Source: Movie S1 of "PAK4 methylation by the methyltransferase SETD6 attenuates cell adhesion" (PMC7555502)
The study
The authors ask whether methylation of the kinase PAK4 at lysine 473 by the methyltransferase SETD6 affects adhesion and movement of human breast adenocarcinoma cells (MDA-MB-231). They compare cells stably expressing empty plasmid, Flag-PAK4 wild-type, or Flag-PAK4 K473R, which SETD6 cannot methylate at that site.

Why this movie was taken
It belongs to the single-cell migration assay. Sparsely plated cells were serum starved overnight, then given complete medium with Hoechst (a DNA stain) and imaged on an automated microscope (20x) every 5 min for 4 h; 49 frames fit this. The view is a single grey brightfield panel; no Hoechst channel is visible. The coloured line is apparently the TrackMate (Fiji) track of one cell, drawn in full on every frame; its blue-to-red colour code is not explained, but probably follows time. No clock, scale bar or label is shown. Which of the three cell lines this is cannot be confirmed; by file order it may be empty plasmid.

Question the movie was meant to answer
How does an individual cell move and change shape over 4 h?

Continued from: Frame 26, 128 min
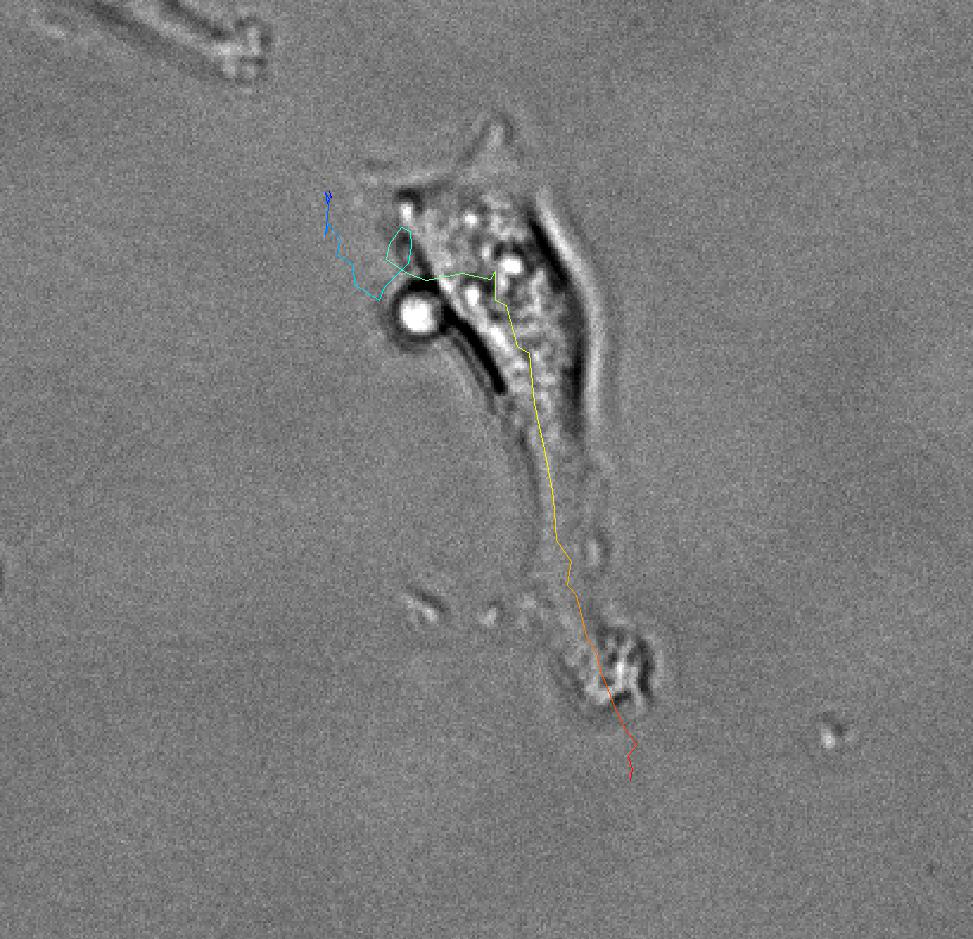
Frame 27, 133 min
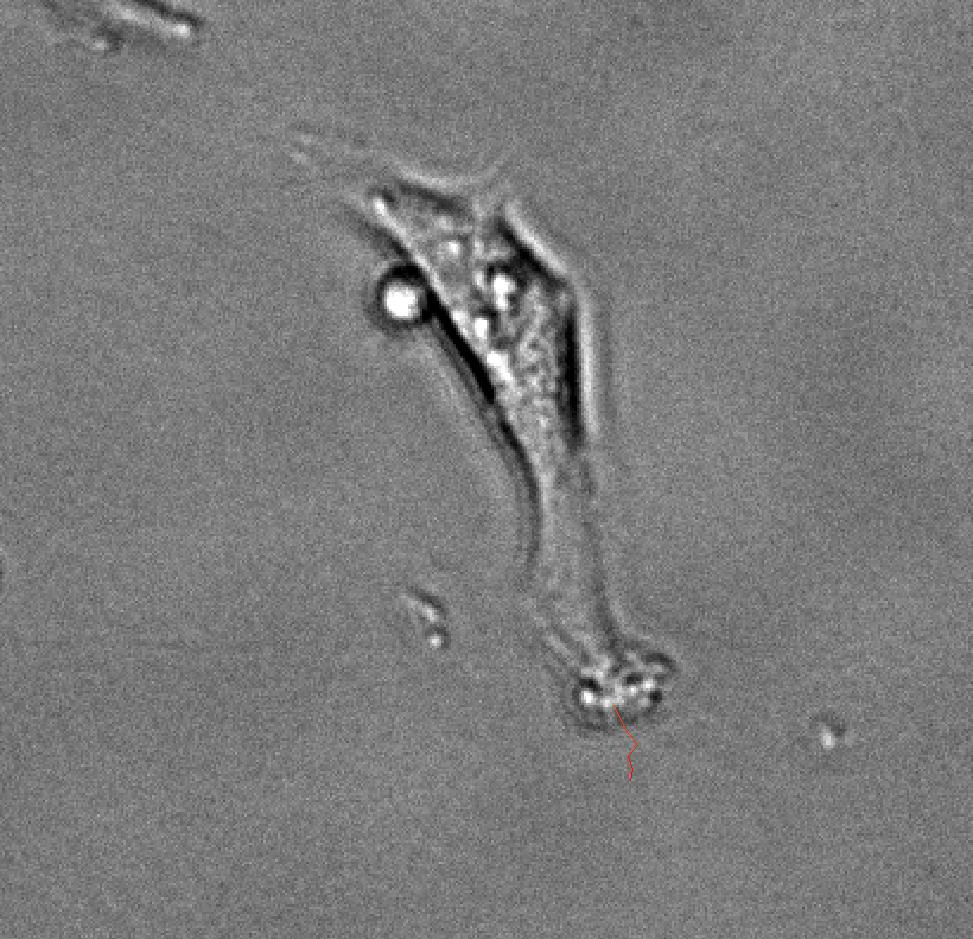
The cell's nuclear region is now advancing along the forward arm, not just lining up with it, so the chosen front is finally gaining traction. The granules around the nucleus moved clearly toward the arm in these 5 min, while debris on the substrate barely moved. Only the last stretch of the track is drawn here, so I rely on the granules.

The rear is not simply following; part of it is growing the other way. The thin sheet's corner beside the sphere extended backward over the substrate into a taper with faint strands beyond it, heading toward the place where the old rear corner had been anchored until about 107 min. Contraction alone cannot push an edge outward, so the rear is probably spreading again, perhaps along retraction fibres left when that corner collapsed; fibres simply becoming easier to see could contribute. The former knob's corner shrank to a trace and the opposite flank pulled inward, as expected under actomyosin tension. The sphere again moved backward as the granules moved forward, so surface and interior are still moving separately; rearward cortical flow or stretching of that flank toward the extending corner could explain this.

The front tip flattened into a compact, granular ruffling cap and advanced only slightly, so the body is now catching up with it.

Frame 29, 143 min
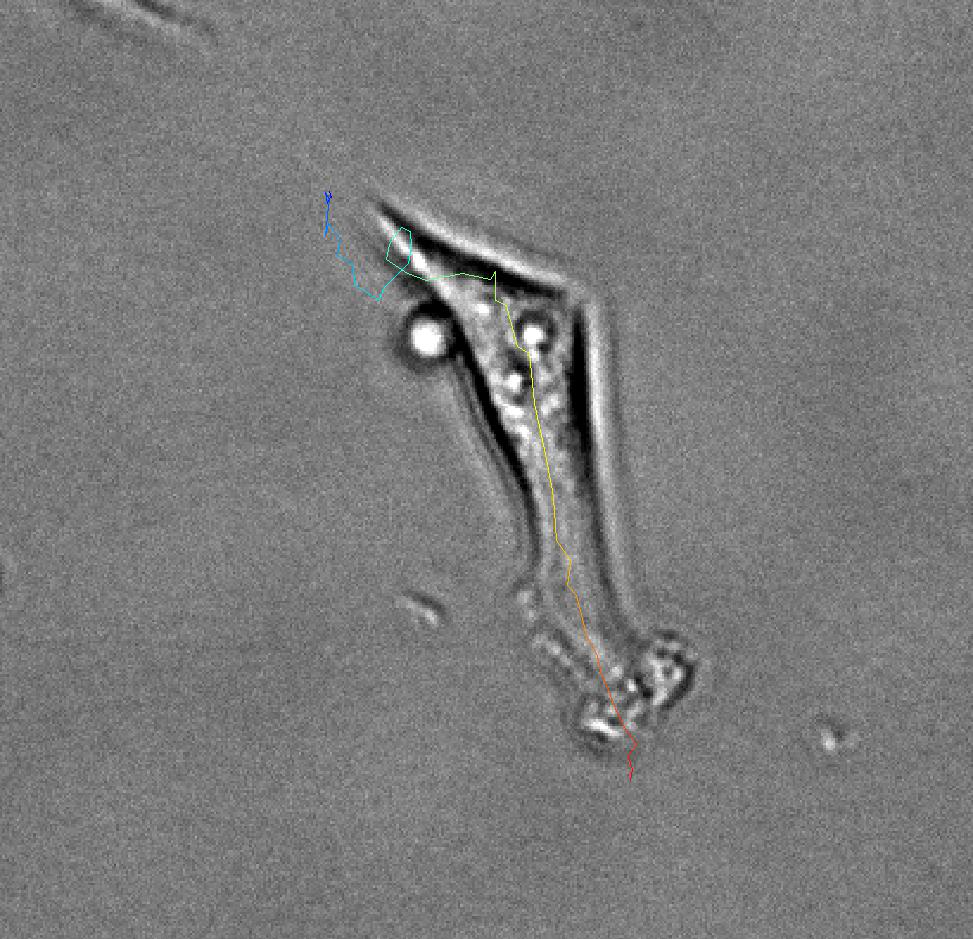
The cell has released most of its rear sheet and pulled its body into the forward arm, completing much of the rear step of the crawling cycle. Until 138 min the rear still held and even grew: the granules around the nucleus crept forward, the sphere hardly moved, and the trailing strand thickened into a granular-tipped process reaching about as far back as the old rear corner once had. By 143 min that process and the sheet had vanished, leaving a taut edge between a short, pointed tail and the opposite corner, so this renewed rear spreading did not last. Granules and sphere jumped forward together by similar amounts, which ends the surface-interior mismatch seen since 117 min. Adhesion failure under actomyosin tension probably caused the jump, with the two sharp corners probably the last rear attachments.

The front advanced far less, so the cell is shortening. Its single cap held through 138 min, then split into two granular lobes, with small ruffles or blebs along the inner flank. Actin assembly may be dividing between two leading sites, a possible prelude to turning, although the cell's overall axis holds.

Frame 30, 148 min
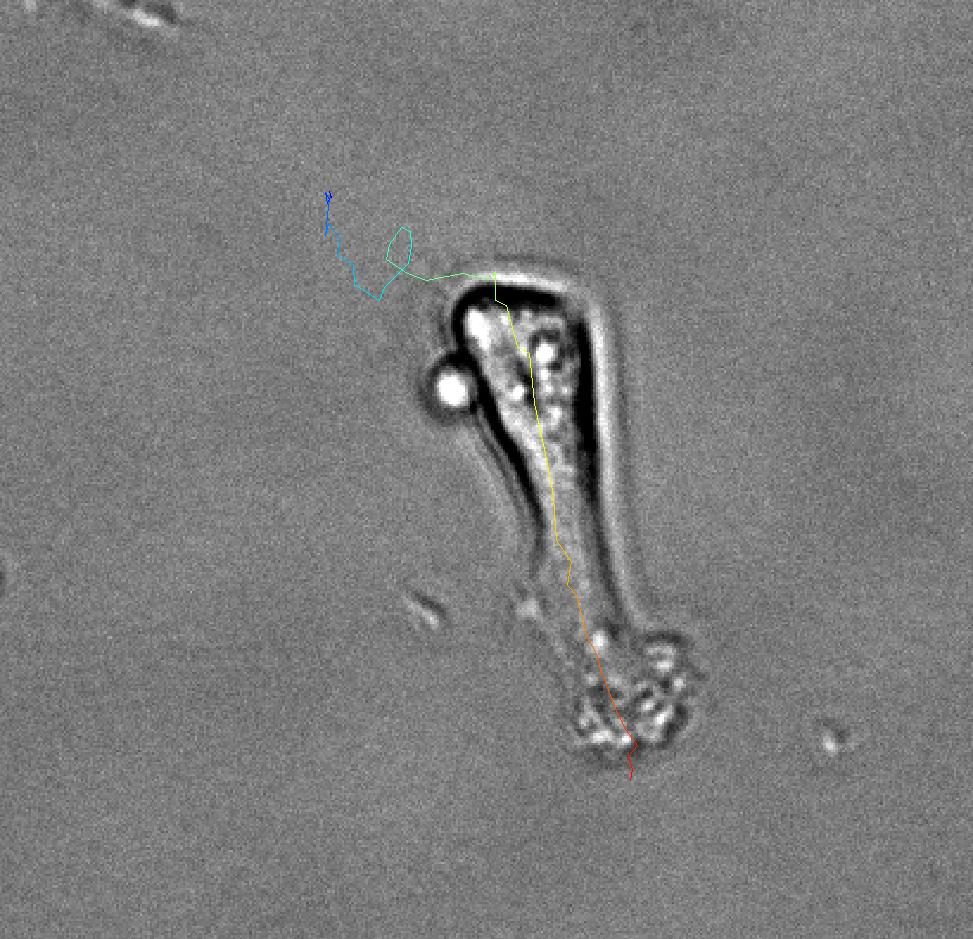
The cell has pulled in its pointed tail, leaving the long axis with a blunt, rounded rear and an active front. The tail collapsed into the body within these 5 min, as expected if its adhesion gave way and stored tension plus actomyosin contraction drew it in. Refractile material now packs the corner where it withdrew, so the rear has probably thickened as it lost spread area.

The recoil was lopsided. The sphere was carried forward more than twice as far as the granules around the nucleus, so the surface near the tail moved most and the surface-interior mismatch has returned. The opposite corner blunted but hardly moved, so it may still grip weakly.

The front barely advanced, so the cell shortened again. Its two granular lobes have spread and joined into one ruffling fan, and the inner-flank ruffles faded. Actin assembly has probably merged across a broader edge, weakening my suggestion that the split foreshadowed a turn.

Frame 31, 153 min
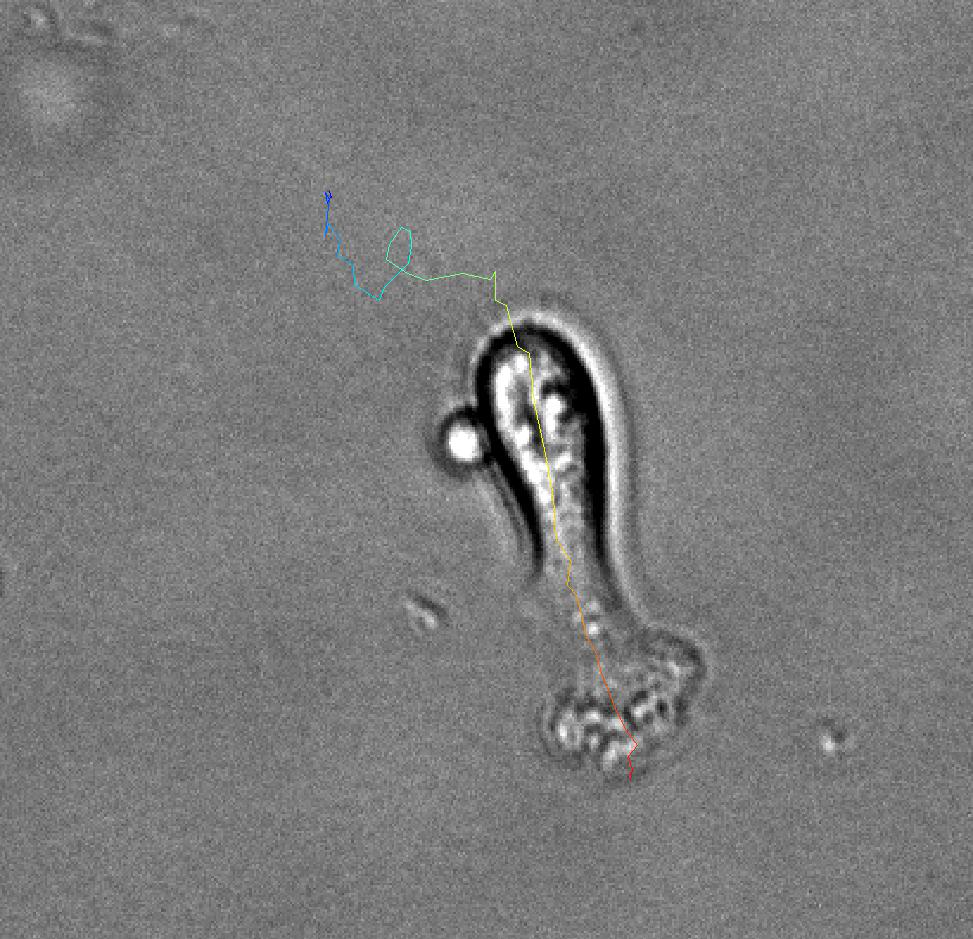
The cell has freed its last obvious rear corner, and its whole body is sliding forward toward the front. That corner, which I thought still gripped weakly at 148 min, has rounded into a smooth, teardrop-shaped rear. The granules around the nucleus and the sphere advanced by nearly equal distances, with the rear margin about two-thirds as far, while debris on the substrate stayed put, so the surface-interior mismatch has gone again. Loss of the corner's adhesions probably let actomyosin contraction move the body almost as one unit. Its stronger edge contrast and denser granules suggest it has rounded up and thickened.

The front hardly lengthened but spread sideways to both flanks, becoming a flatter hammerhead joined to the body by a neck, while a small nub on the flank just behind it disappeared. Actin assembly probably now widens the front, and this broad attachment could supply the traction that draws the body in. With the front nearly stationary, the cell shortened once more.

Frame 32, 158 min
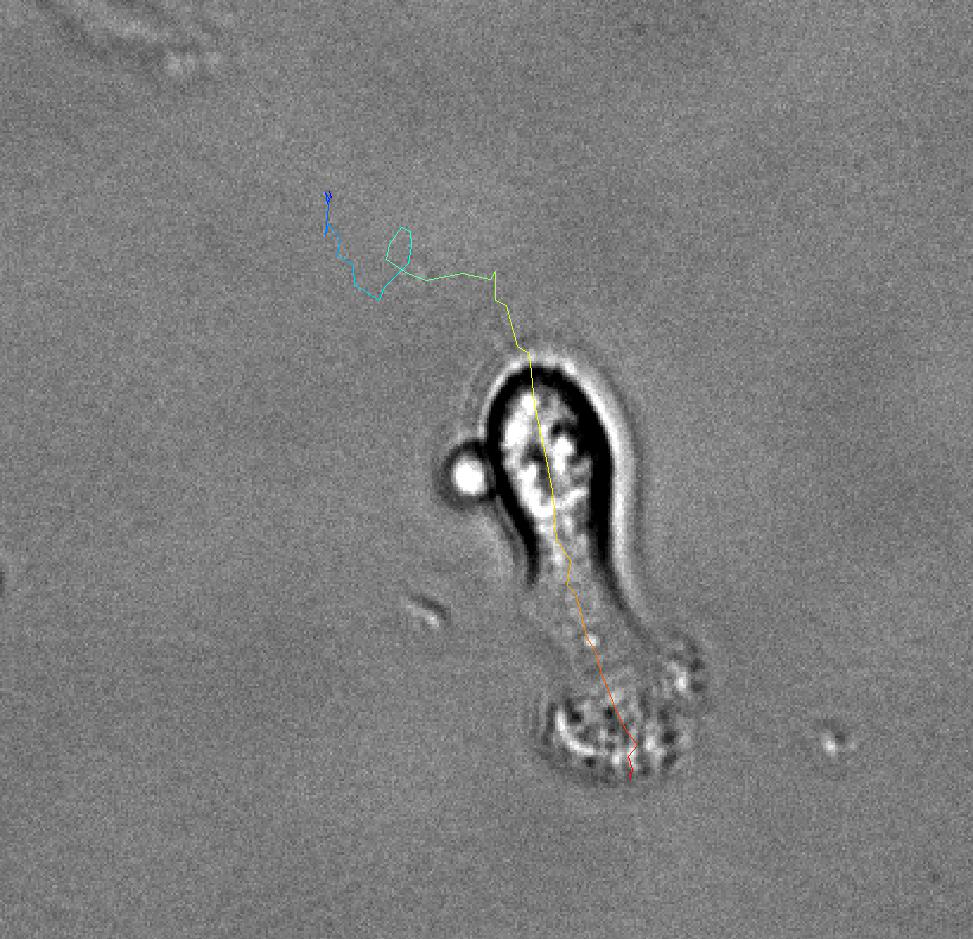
The cell keeps drawing its body forward as one unit. The rear margin kept the pace of the previous 5 min and the granules around the nucleus, though slower than before, advanced by nearly the same distance; the sphere moved slightly less, and substrate debris stayed put, so surface and interior still move together. With no rear corner left to tear free, this steady slide looks more like continued contraction than a single recoil, though slow relaxation of stored tension could contribute.

The granules have packed into a shorter, rounder body with a sharp forward boundary, beyond which the neck is flat and sparse. The thick part of the body ends almost where it did before, so the cell is compressing behind the neck rather than flowing freely into it, perhaps because the nucleus resists squeezing.

The front advanced less than the body. Its hammerhead has resolved into a rounded, ruffling fan with a curved ridge, while the outer side lobe shrank into small granular remnants. Actin assembly is probably refocusing along the axis, so the sideways widening at 153 min was brief.

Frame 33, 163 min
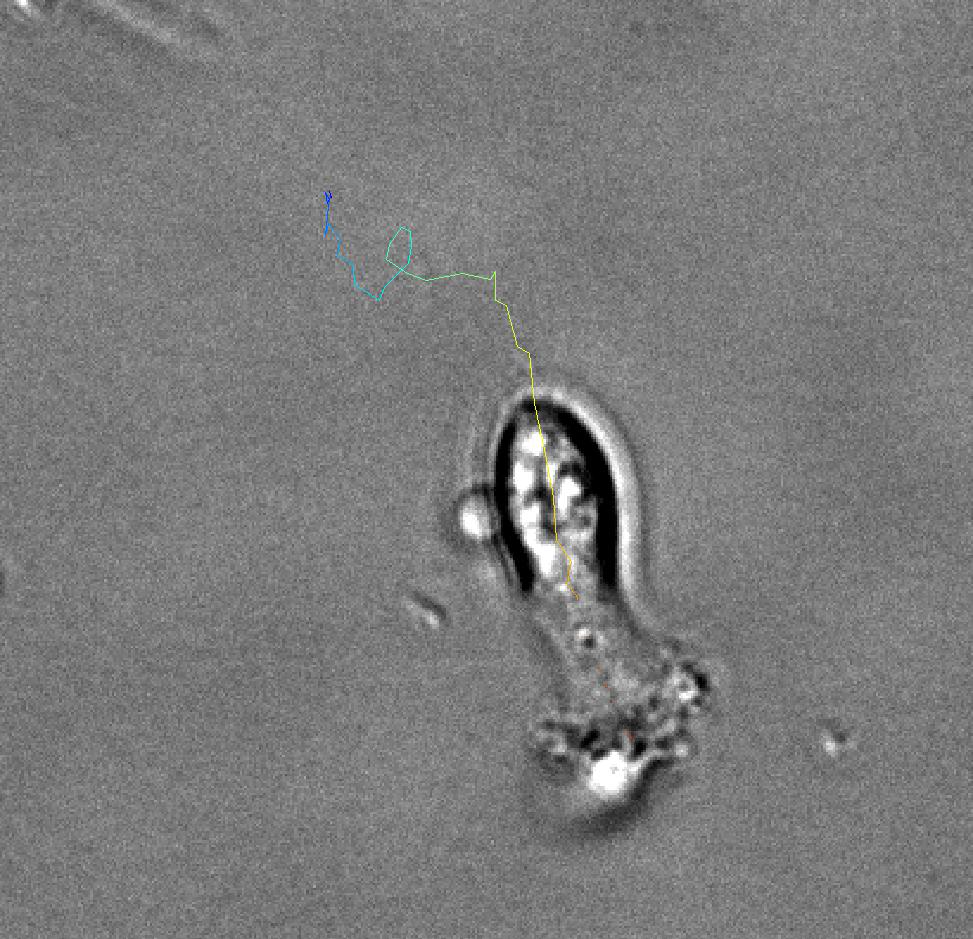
The cell is still hauling its body forward, and the contents are now flowing into the neck instead of piling up behind it. The granules around the nucleus and the attached sphere advanced slightly more than the rear margin, while substrate debris stayed put. The sharp granule boundary has gone: bright granules now reach the base of the neck, and the body has lengthened and narrowed toward the rear. The neck therefore resisted only briefly, weakening my suggestion that the nucleus was blocked there. A vesicle-like spot in the neck hardly moved, so the neck is probably still held by adhesions as contraction drives the body toward it.

At the front, ruffles form a band across the axis, and the outer side lobe regrew, so, contrary to 158 min, activity has not settled on the axis. A very bright, out-of-focus lump with a blurred shadow now lies over the tip. It is probably a particle floating above the cell, like the blurred body that passed near the sphere at 46 min, although an upfolded ruffle or large bleb could look similar. It is therefore no evidence that the front has advanced.

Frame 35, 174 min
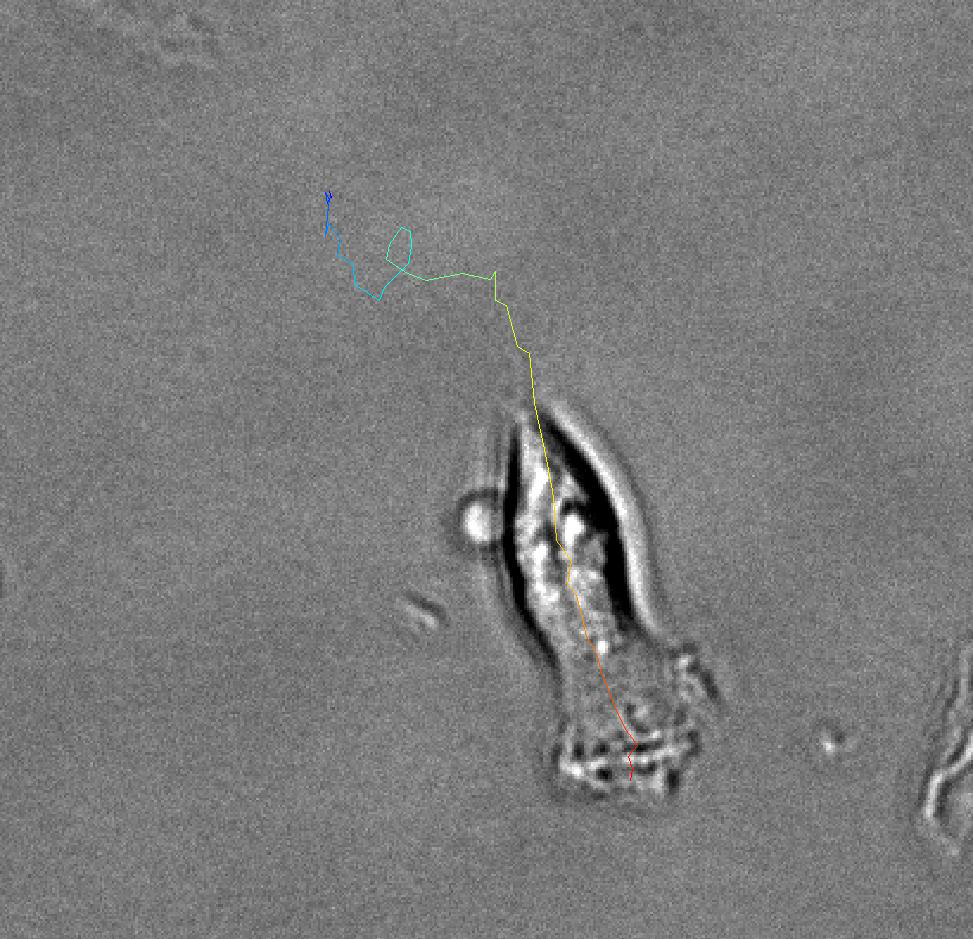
The cell is flowing into its neck while its rear stays behind, so contraction no longer moves the whole body as one unit. The granules around the nucleus advanced through both 5 min steps, though at about half their previous pace or less, while the attached sphere and rear end barely moved. The rounded rear drew into a narrow taper by 169 min, losing its dark, thick-looking rim at the tip, so it has probably thinned and may have gripped the substrate again, though contents simply leaving it could look similar. Thick cytoplasm now extends farther along the sphere's flank, lengthening the body as the neck fills.

At the front, the bright, blurred lump was gone by 169 min without leaving a lasting change in the edge beneath it, which supports a floating particle. The ruffled band edged forward and by 174 min formed stacked crosswise ridges, perhaps successive actin-driven ruffles folding back. The outer side lobe flattened and then ruffled again as a narrow strip, remaining a minor competitor.

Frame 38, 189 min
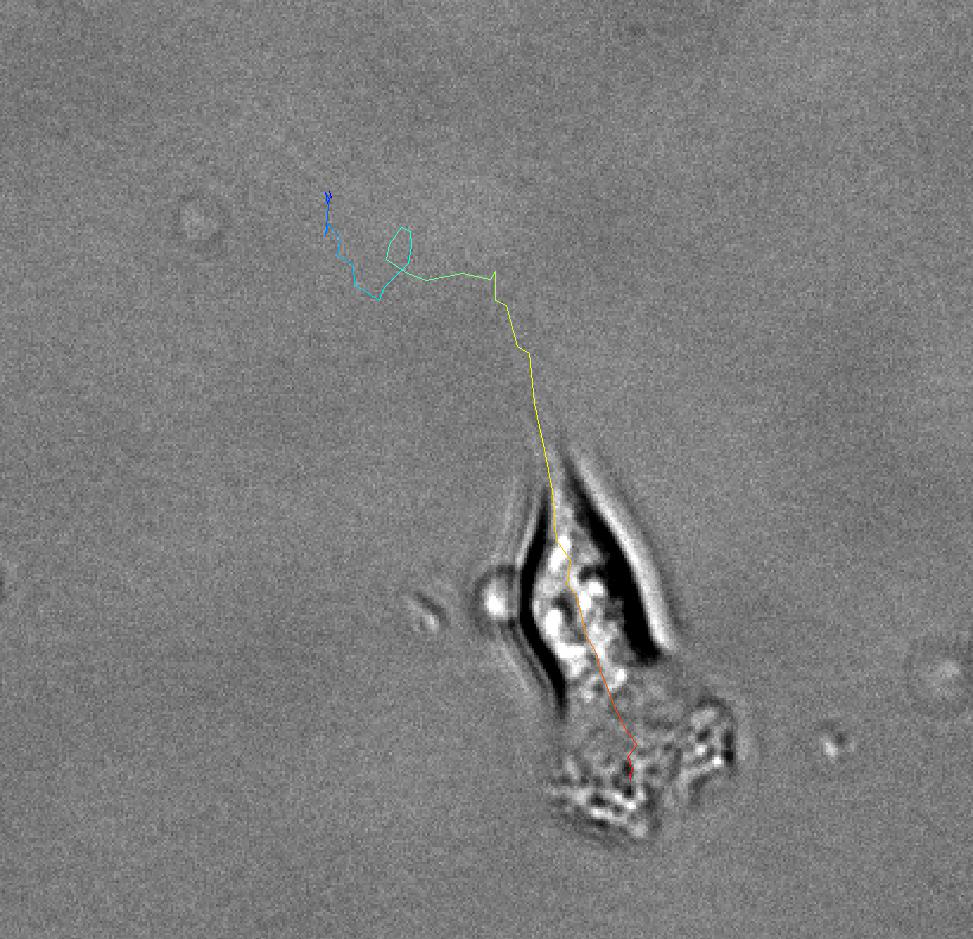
The cell is moving as one unit again: its rear has let go and is sliding forward while the front splits into two lobes. The rear taper, attached sphere and granules around the nucleus all advanced in every step, the sphere slightly more than the granules and fastest between 179 and 184 min, while substrate debris stayed put. The rear grip I suggested at 174 min was therefore weak or brief. Continued actomyosin contraction probably draws the body onto the adhesions beneath the flat neck, and bulky granules now sit close behind it.

The front advanced less than the body, so the cell shortened. Its stacked ridges broke up by 179 min as the outer side lobe enlarged and joined them in one broad ruffling edge. By 189 min a quieter gap separated a narrower, advancing tip from a thick side lobe. Actin assembly is probably shared between both, so calling the side lobe a minor competitor was premature; it could redirect the cell if it gains traction.

